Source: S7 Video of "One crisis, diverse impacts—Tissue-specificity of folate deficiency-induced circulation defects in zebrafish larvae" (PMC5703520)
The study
The authors lower folate inside zebrafish cells by expressing γ-glutamylhydrolase (γGH) fused to EGFP. The enzyme turns folate polyglutamates into monoglutamates, which leave the cell. They examine how this affects embryonic development, particularly blood and heart.

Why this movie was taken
It is part of the tests of cell migration. A plasmid was injected into one single cell of wild-type embryos at the 64-cell stage (about 2 hpf): EGFP alone (left, control) or EGFP-γGH (right). Green fluorescence marks the cells expressing the injected plasmid. Two embryos are seen side by side; the first frame looks like a green-tinted transmitted-light view and the last is dark with green fluorescence. Recorded under a fluorescence dissecting microscope from 6 to 7 hpf, stated as one frame per 30 s; the file has 244 frames, more than this predicts, so the exact time per file frame is unsure. No clock or scale bar is visible in the two frames seen.

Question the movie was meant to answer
How do the labelled blastomeres move during this hour, and does their movement differ, or not, between EGFP and EGFP-γGH?

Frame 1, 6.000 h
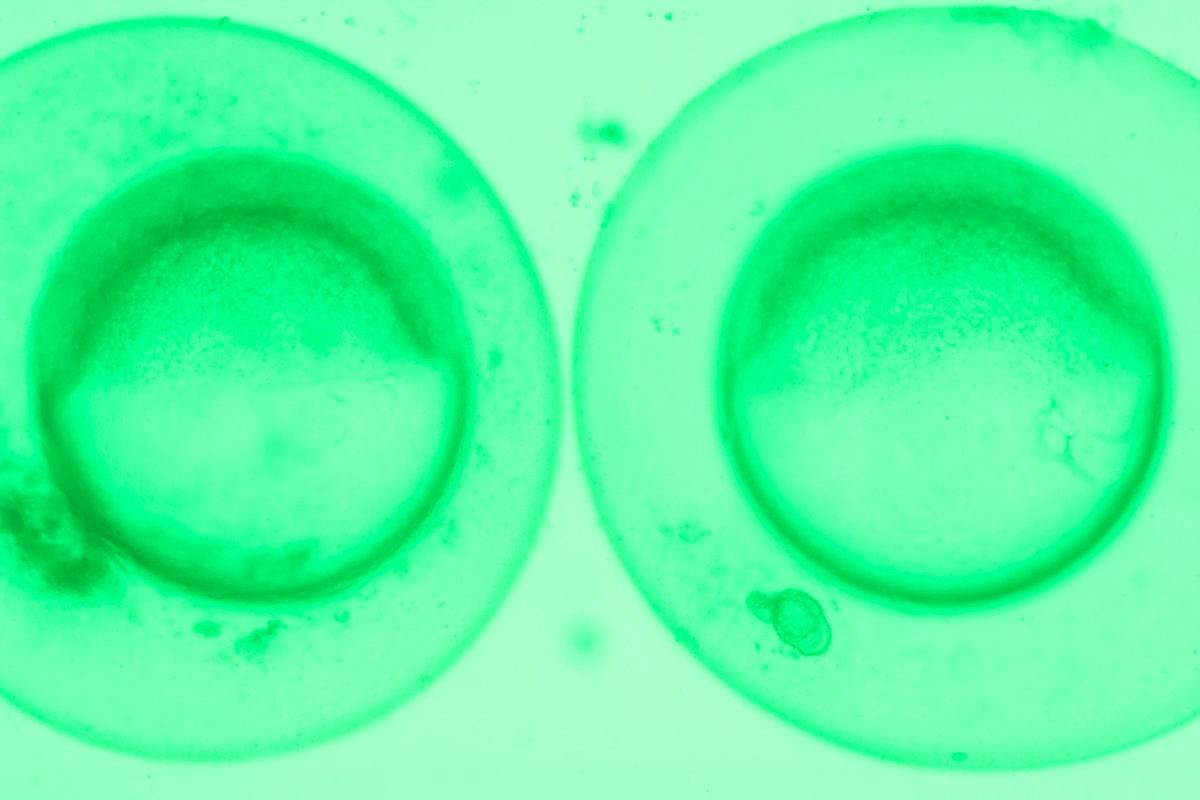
Each zebrafish embryo is a cap of blastoderm cells spreading over one large yolk cell inside its chorion. The blastoderm consists of deep cells under a thin enveloping layer, and it rests on the yolk syncytial layer. From other work, the yolk syncytial layer pulls the enveloping layer vegetally, while deep cells intercalate radially, without a preferred direction, and migrate into the space that opens between the two (PMC3744077, up to 50% epiboly). From about 50% epiboly, marginal deep cells also internalize as mesendoderm, while others converge dorsally.

Both embryos now appear to be at about half coverage: the granular, cell-rich cap ends near the yolk equator, leaving the vegetal yolk bare and clear. That fits roughly 50% epiboly to early shield stage, and the two look closely matched at the start. I cannot make out a shield, so their dorsal sides are unknown.

The plasmid went into one blastomere at the 64-cell stage, so its descendants should form a mosaic clone among wild-type neighbours. In the right embryo, EGFP-γGH should strip glutamates from folates and let them leak out, limiting one-carbon supply for nucleotide synthesis and methylation. The test is therefore whether depleted cells can still migrate within a mostly normal embryo. This transmitted-light view shows contrast from tissue thickness, so the clones cannot be identified yet.

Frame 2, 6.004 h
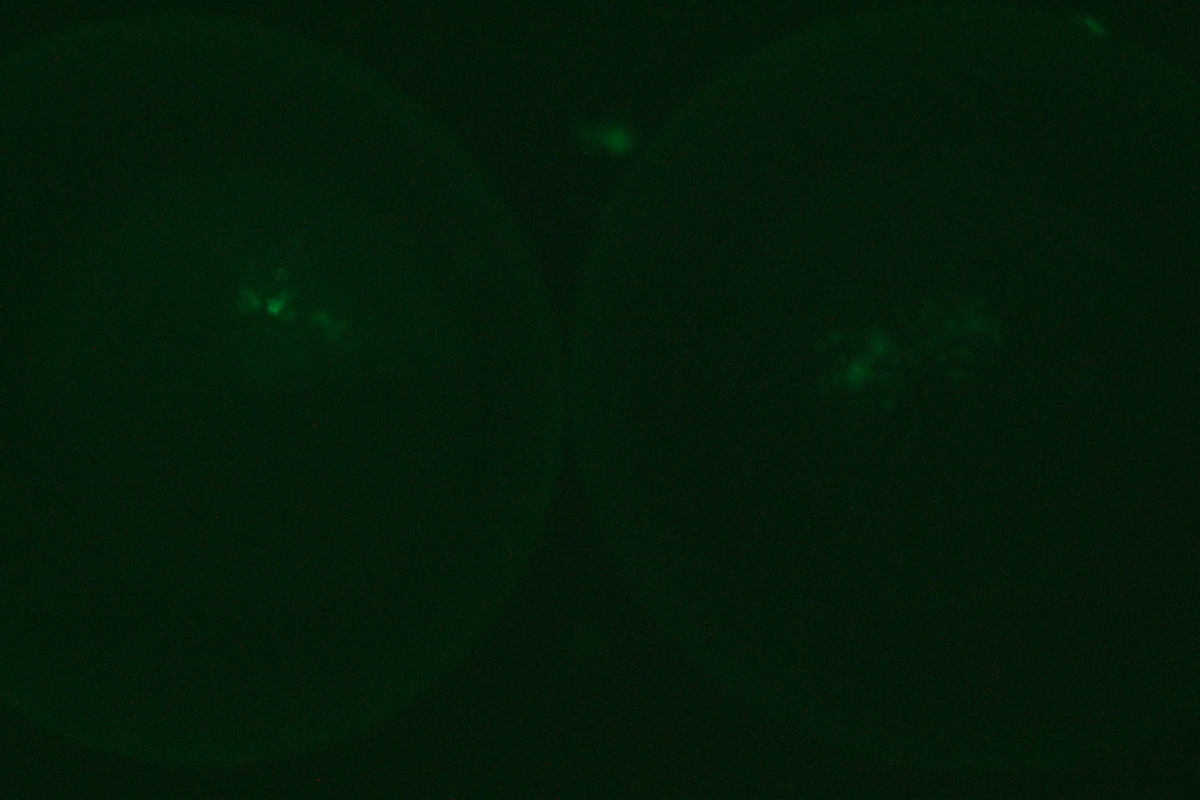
The two clones now show themselves: EGFP in the control and EGFP-γGH in the other embryo mark descendants of the injected blastomere, so both transgenes are already being expressed. The switch to fluorescence is only a change of illumination, so no movement can be read from it yet.

Both clones lie within the blastoderm, and each is already broken into loose groups with dark gaps, presumably filled by wild-type cells. In other work, such scattering comes from radial intercalation during epiboly. The control clone has a small cluster around one bright cell and a fainter group beside it. The γGH clone spreads wider, in two groups, the nearer one reaching close to the margin. Uneven brightness probably reflects unequal plasmid inheritance or cell depth, so it does not measure folate loss.

These starting positions matter: marginal cells may internalize while more animal cells continue epiboly, so later differences in path need not come from γGH.

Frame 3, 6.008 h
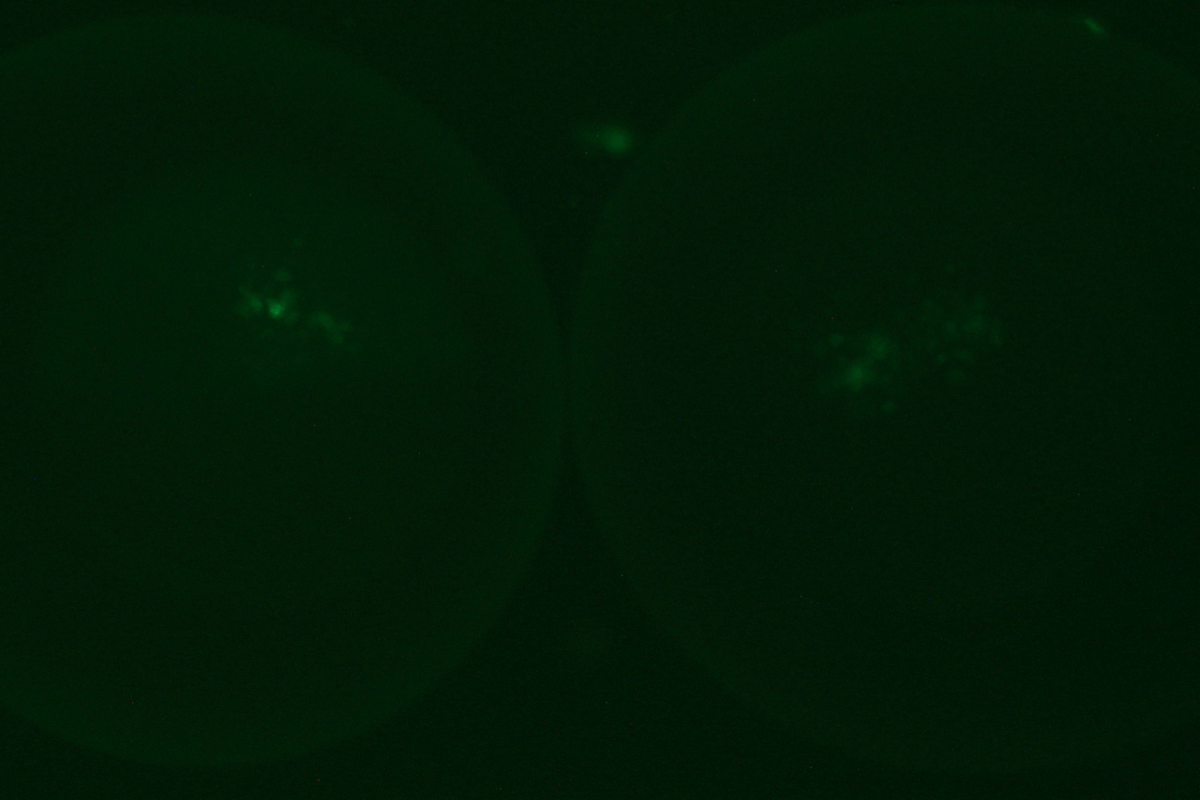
Neither clone has visibly rearranged: the EGFP cells keep their cluster around the brightest cell with the smaller group beside it, and the EGFP-γGH cells keep their two loose groups with the same dark gap between them. That is expected over such a short interval. In other zebrafish gastrulae, deep cells crawl at roughly one to a few micrometres per minute, so in 15 to 30 s a cell would cover only a small fraction of its own diameter. The stillness therefore says nothing yet about whether folate loss slows migration.

The control clone also has a faint haze on the side of its bright cluster facing the bare yolk, probably labelled cells that are dimmer or lie deeper and out of focus. Its slightly clearer appearance now is within frame-to-frame flicker, so I would not read it as new expression or cells arriving. These positions serve as the baseline for both clones.

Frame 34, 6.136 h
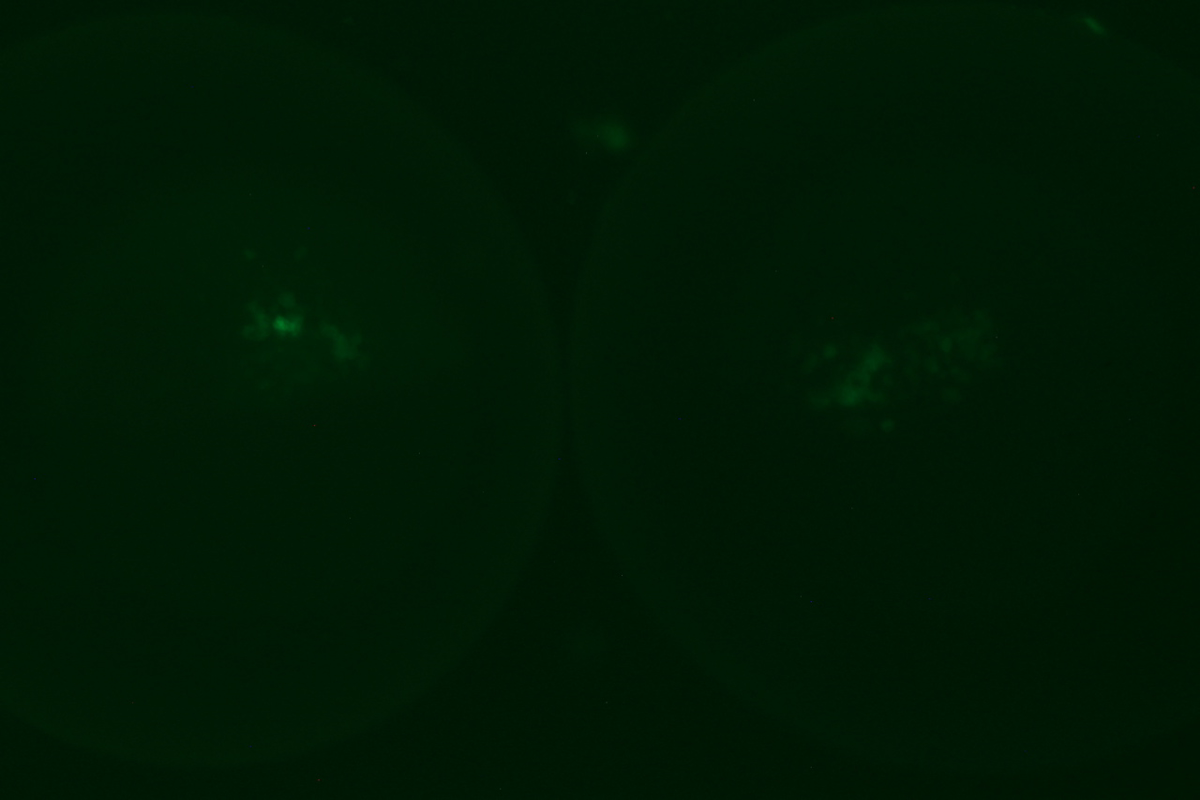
Both clones are now moving toward the bare yolk, as expected if epiboly is carrying the blastoderm vegetally. The brightest EGFP cell and its side group advance gradually and together, about 20 µm with a slight sideways component (taking the chorion as about 1.1 mm across). In the EGFP-γGH clone, the cell at the leading edge and cells of the far group all advance about 25 µm, so both γGH groups travel together and no slower than the control. That is roughly 3 µm/min; the uncertain clock could halve it, but it affects both embryos equally.

Of two faint EGFP cells on the animal side of the control cluster, one barely advances and the other keeps closer pace, so the gap behind the cluster widens on one side. That argues against the embryo simply rolling in its chorion, and suggests deep cells move at different rates, perhaps at different depths. Wild-type neighbours could carry γGH cells passively, so matching advance does not yet show normal active migration. The γGH clone's total signal rises by about 15% although the background dims, so EGFP-γGH is probably still accumulating, or more labelled cells are coming into view.

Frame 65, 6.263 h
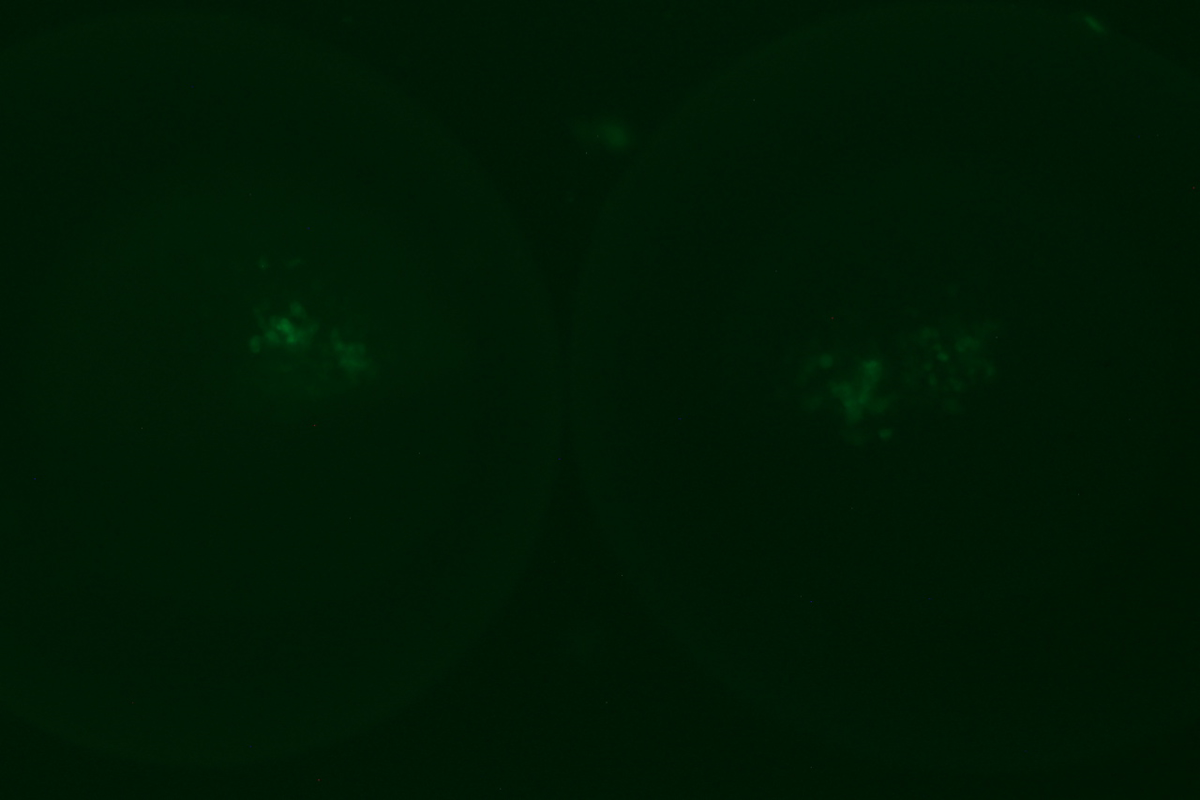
Both clones keep moving toward the bare yolk, with most γGH cells slower than before: the EGFP side group advances about 20 µm, the leading EGFP-γGH cell about 13 µm, and far-group γGH cells 15-18 µm, or roughly 2-3 µm/min on the nominal clock. The two γGH groups continue to advance together, and at this resolution γGH cells show no obvious deficit.

The control clone also loosens. Its brightest spot gradually resolves into several smaller ones, and a cell on its outer edge becomes distinct as it shifts vegetally. This is probably packed sister cells separating as deep cells crawl or intercalate; division is possible but not resolved. γGH cells also look more discrete, so sharper focus or cells lying nearer the surface may contribute in both. Total EGFP signal rises in both clones, by about 15% in the control and 25% in γGH, while the background dims slightly; continued protein accumulation is the simplest explanation, with cells coming into focus as the alternative.

The two faint EGFP cells on the animal side now both follow at a similar pace to the clone and draw closer to each other. The earlier lag of one of them was therefore temporary, and a little whole-embryo rolling cannot be excluded, though rolling alone is unlikely to explain these changes in spacing.

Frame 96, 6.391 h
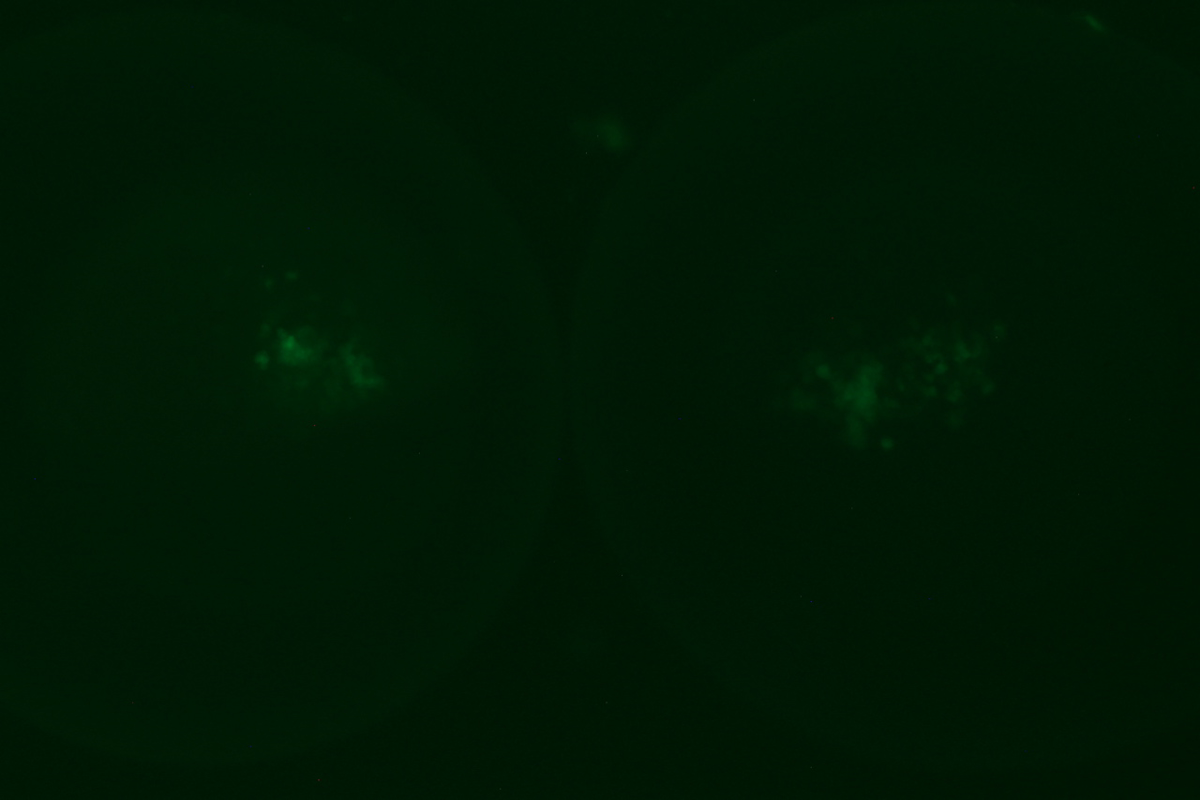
Both clones continue vegetally with the spreading blastoderm. Most EGFP cells advance about 20-30 µm, including the outer-edge cell, the side group and the two faint animal cells, while the leading EGFP-γGH cell covers about 15-20 µm. That small difference is not convincing evidence of slower γGH migration, because starting latitude, foreshortening on the curved yolk and slight rolling could all produce it.

Within this shared advance, cells still change neighbours. The two faint EGFP cells draw closer together, and the side group lengthens toward the bare yolk. The γGH clone also broadens at its flank, where dim cells become visible, and its two groups look less sharply separated. Intercalation with unlabelled cells probably contributes, although γGH cells newly coming into focus could look the same.

The control's brightest spots blur back into a compact core, so their earlier separation was at least partly a change of focus or depth, not lasting dispersal.

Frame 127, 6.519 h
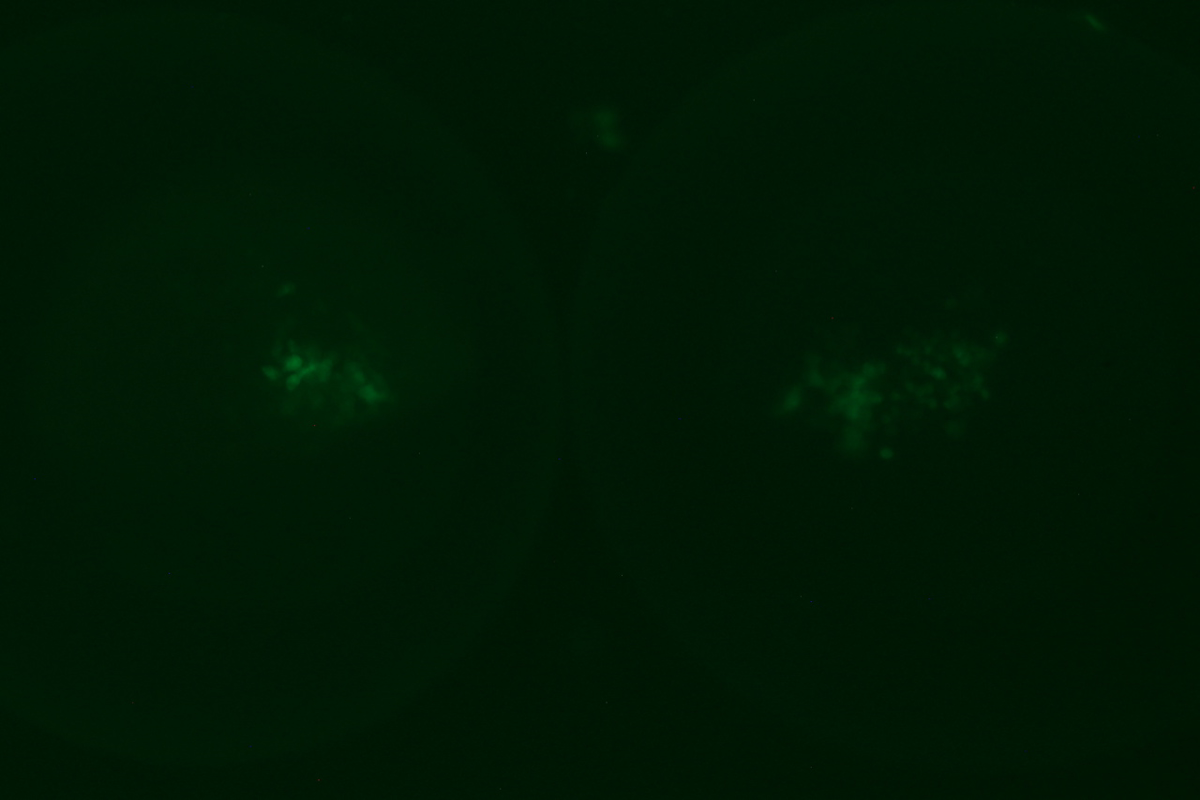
Both clones continue vegetally with epiboly, at a fairly steady pace. The brightest EGFP cells advance roughly 20-28 µm, while the leading EGFP-γGH cell covers about 15 µm and far-group cells 10-15 µm, nearer 2 µm/min on the nominal clock. The control has now led for two intervals, but with one embryo each and the tilt and rolling uncertainties, this remains only a hint of slower γGH movement.

The control cells also rearrange locally. The outer-edge EGFP cell draws in toward the core, which resolves into a short chain reaching toward the side group. The two faint animal cells close up until they merge into one spot, so they have met or overlap at different depths. Deep cells crawling and intercalating probably explain this, with focus contributing. Many much dimmer spots are also visible across the control cap, well outside the clone, and some move vegetally too. They are probably weakly labelled cells, in which case the EGFP mosaic extends beyond one compact clone.

The γGH clone widens by about 25 µm, from roughly 300 to 320 µm. The dim cells on its near flank become a clearer, brighter group and drift outward by 10-20 µm, away from the far group, whose outer edge stays put. Rising into focus explains their brightness but not all of this spread. γGH cells thus still travel with the blastoderm, but the nearer group now has a sideways component of its own.

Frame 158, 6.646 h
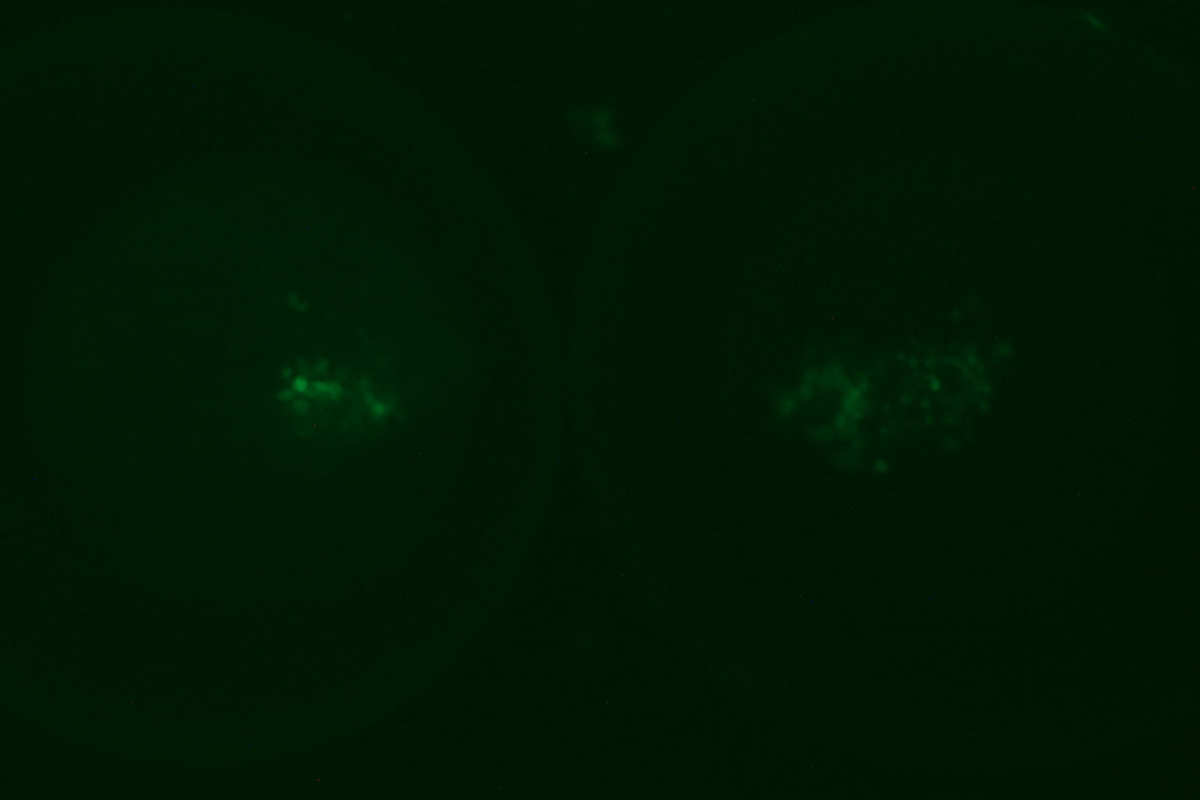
Both clones keep travelling vegetally with epiboly while their cells spread apart locally. The EGFP side group advances about 25 µm with a sideways drift, and the leading EGFP-γGH cell and far γGH group about 15-20 µm. γGH cells still keep pace with their surrounding tissue, and the small control lead, now repeated, remains confounded by latitude, tilt and possible rolling.

The control core opens into several distinct cells around a bright one. In the nearer γGH group, a compact patch becomes a loop around a dark gap, probably occupied by wild-type cells, while the far group resolves into many separate cells. Intercalation would explain both changes, though sharper focus contributes. The γGH clone also widens slightly as cells on its two flanks move apart, so folate-depleted cells are evidently not locked into one coherent mass.

The two faint animal EGFP cells are distinct again, so their earlier merging was a temporary close approach or overlap in depth.

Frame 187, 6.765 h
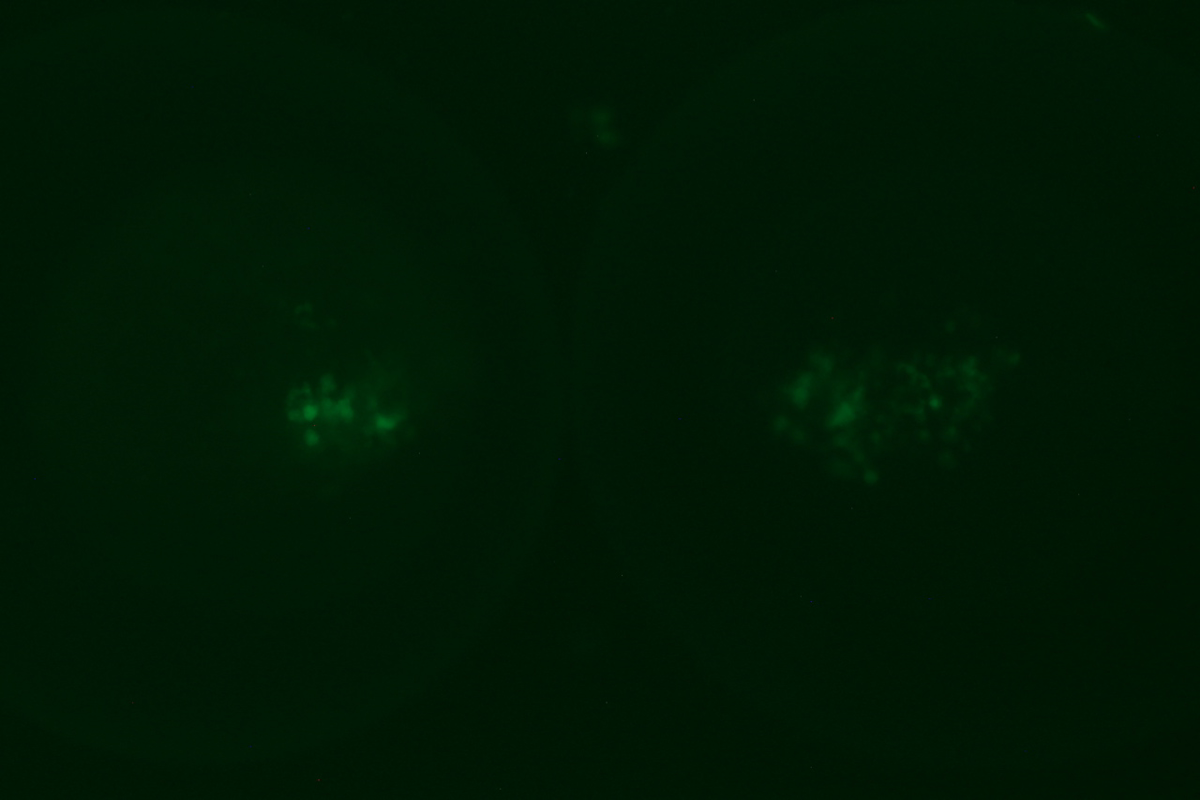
Epiboly still carries both clones vegetally, but cells within each clone now advance at clearly different rates. The bright EGFP core moves steadily by about 40 µm, while the side group and the two faint animal cells each cover only about 20 µm, so the core closes much of its distance to the side group and leaves the faint pair behind. A dim EGFP cell on the core's vegetal side advances even faster, by about 50 µm, and brightens, so it probably crawls ahead of the core while also coming into focus or rising toward the surface. A third faint spot now accompanies the animal pair.

The leading EGFP-γGH cell advances about 16 µm, and the brightest cell of the far group about 27 µm, slightly more than the control side group. Because the spread within the control clone matches or exceeds the difference between embryos, the earlier hint of slower γGH migration is weakened.

The γGH loop breaks into separate patches, and the clone's flanks move slightly farther apart. γGH cells therefore still exchange neighbours, probably by intercalating with wild-type cells, though focus may exaggerate the separation. I see no narrowing that would indicate convergence.

